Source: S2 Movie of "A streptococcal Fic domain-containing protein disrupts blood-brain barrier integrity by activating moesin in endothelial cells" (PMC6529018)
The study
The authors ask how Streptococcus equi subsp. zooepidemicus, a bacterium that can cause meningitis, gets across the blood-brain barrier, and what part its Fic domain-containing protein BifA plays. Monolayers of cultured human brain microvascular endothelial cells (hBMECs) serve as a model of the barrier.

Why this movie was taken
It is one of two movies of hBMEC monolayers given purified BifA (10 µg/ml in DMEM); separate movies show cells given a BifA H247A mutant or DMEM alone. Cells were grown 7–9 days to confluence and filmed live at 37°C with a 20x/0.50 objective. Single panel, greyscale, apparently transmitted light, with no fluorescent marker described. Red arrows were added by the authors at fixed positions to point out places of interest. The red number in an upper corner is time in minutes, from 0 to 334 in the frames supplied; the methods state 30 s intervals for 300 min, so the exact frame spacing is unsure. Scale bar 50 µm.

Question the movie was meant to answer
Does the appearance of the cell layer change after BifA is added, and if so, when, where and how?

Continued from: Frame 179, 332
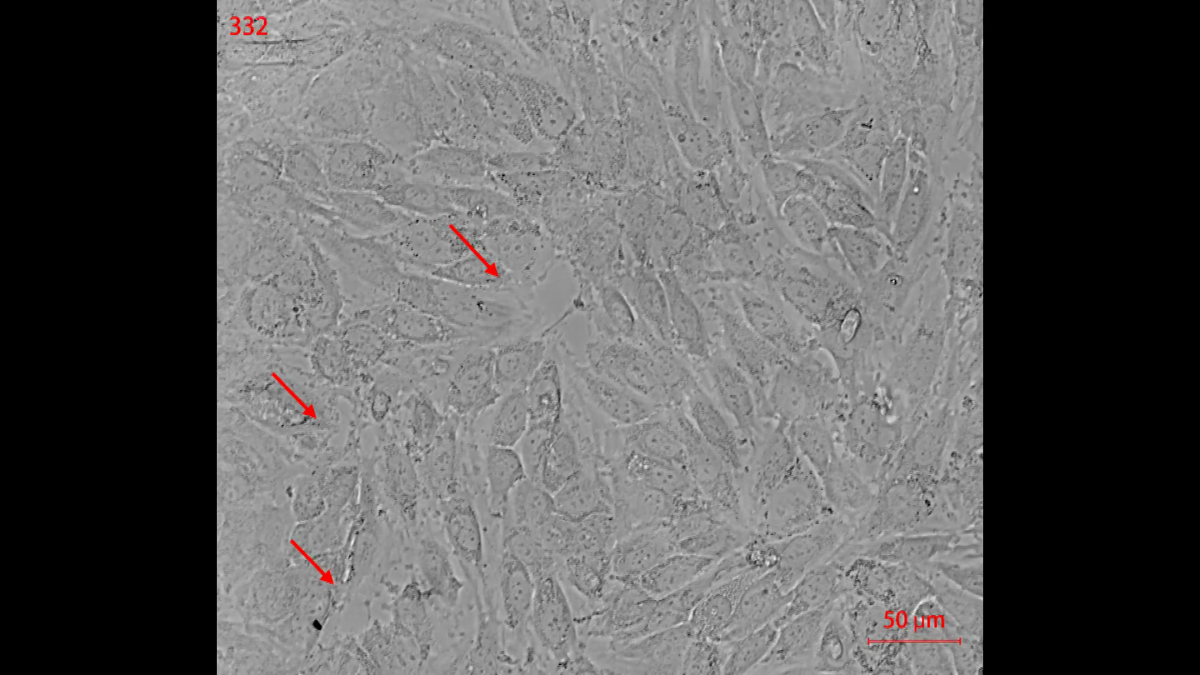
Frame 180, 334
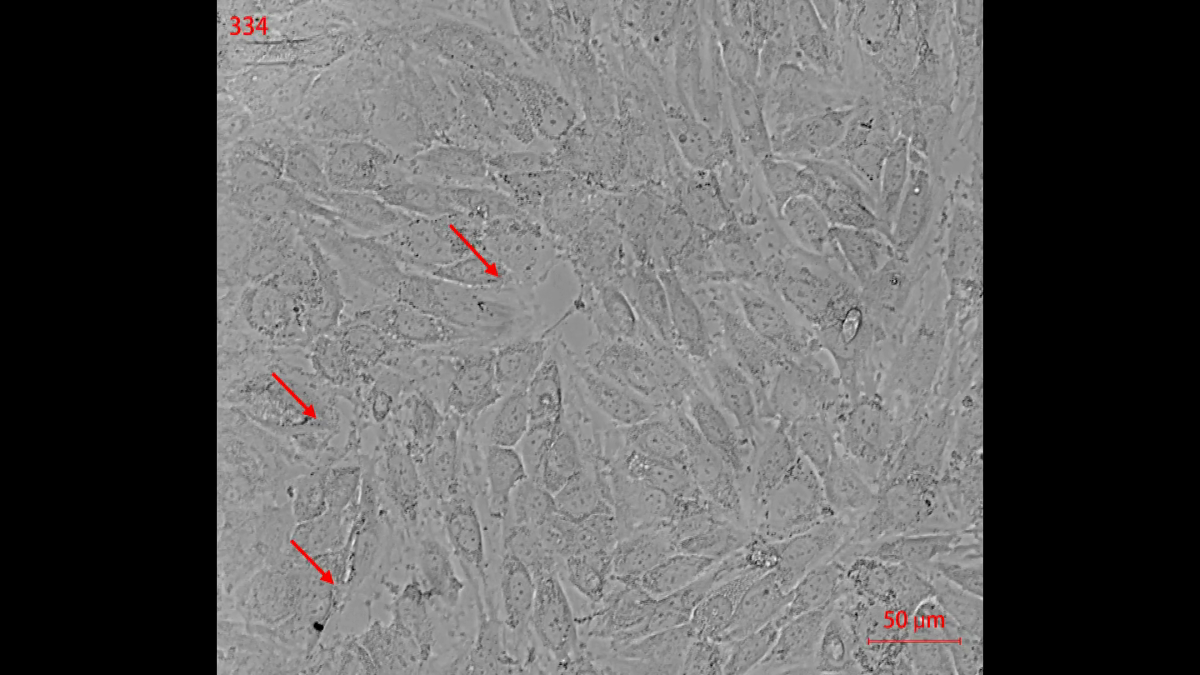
The endothelial sheet ends the record still largely joined, but with persistent openings, or extremely thin areas, at the central arrow rather than collapse. Over these two minutes the larger patch, about 20 by 26 µm, and the smaller one across the strand keep their outlines, and the strand to the dark knob still spans the gap between them, so the residual attachment probably still bears tension. The smooth areas by the other two arrows and the bright seams below the centre are also unchanged.

The rounded cell beside the broad striated cell stays narrow, but its outline is sharper again, so its dimming at clock 332 was probably partly orientation or focus rather than flattening. It has neither re-spread nor visibly detached. The refractile cluster in the right half is gone, leaving spread cells beneath, which favours loose material over rounding.

The companion movies help to weigh this. The other BifA monolayer develops larger, equally featureless and lasting openings, whereas none of comparable persistence forms with H247A or medium. Rounded, vacuolated cells are also present in those controls, so lasting openings, not rounding, are the change that goes with BifA. Leakage would still need permeability or junction measurements.

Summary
Brain endothelial cells form a barrier by balancing cell–cell and cell–substrate adhesion against actomyosin pull. At clock 0 they make a spread, essentially continuous sheet. From about clock 7 a spindle-shaped cell at the central arrow withdraws a process that had held fast, probably after an adhesion under load failed: about 13 µm by clock 13, then more slowly to clock 35. By about clock 47 a nearly featureless opening some 15 µm wide lies there. It widens as the cell on its far side contracts, reaches about 240 µm² by clock 106 and persists to the end at roughly 20 by 26 µm. From about clock 274 a second opening forms beside it, while the process between them thins to a strand that probably bears tension.

At the middle arrow a smooth patch opens between about clock 95 and 125 and is largely re-covered by clock 224, with a new slot beside it later. Near the lower arrow a scalloped margin borders a smooth area by clock 95, which looks larger by clock 157. Elsewhere cells draw in margins singly while other seams close, and from clock 239 a small cell beside the broad striated cell rounds up. Most cells stay spread throughout, with no collapse or mass lysis.

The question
The layer does change. Openings form slowly and locally, first at the central arrow (process retraction by clock 13, lasting gap from about clock 47), then at the middle and lower arrows from about clock 95. The form is withdrawal of margins between cells that remain spread, not general contraction.

The companion movies make a BifA effect likely. In the second half of the recordings, the largest area that stayed featureless most of the time was about 200 µm² here and 550 µm² in the other BifA movie, against about 5–50 µm² with H247A or medium. Smooth areas of similar size occur in one medium movie but do not last in place, and rounded, vacuolated cells appear in controls, so those features are not specific. There are only two movies per condition, the two H247A views seem to overlap, and unlabelled contrast cannot tell bare substrate from an ultrathin lamella or show leakage.

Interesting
First, the central opening does not refill over almost 290 minutes, although nearby seams close and the middle patch is re-covered. Its bordering cells may be unable to protrude or may be held back by tension. BifA is reported to activate moesin in brain endothelial cells, and in neutrophils to raise phosphorylated ezrin and activate Rac1 (PMC9138245), so a changed membrane–actin link is a plausible cause. I am fairly sure of the persistence, not of the cause. Membrane, F-actin and phospho-moesin labels, with laser cutting of the strand, would test this.

Second, the cell that rounds beside the broad striated cell creeps along its neighbours without visibly tearing them, and another rounded cell at lower right seems to flatten again after clock 319. Rounding and gap formation therefore look separable. I am moderately sure of the shapes, unsure of death. A caspase reporter with junction labelling and a permeant tracer would test it.

Third, the broad cell narrows and shows fewer parallel striations by clocks 267 and 334 than at clock 37. It may be losing stress fibres, but focus or overlying cells could hide them, so my confidence is low. Live actin imaging and RhoA activity measurements with BifA, H247A and medium would decide.

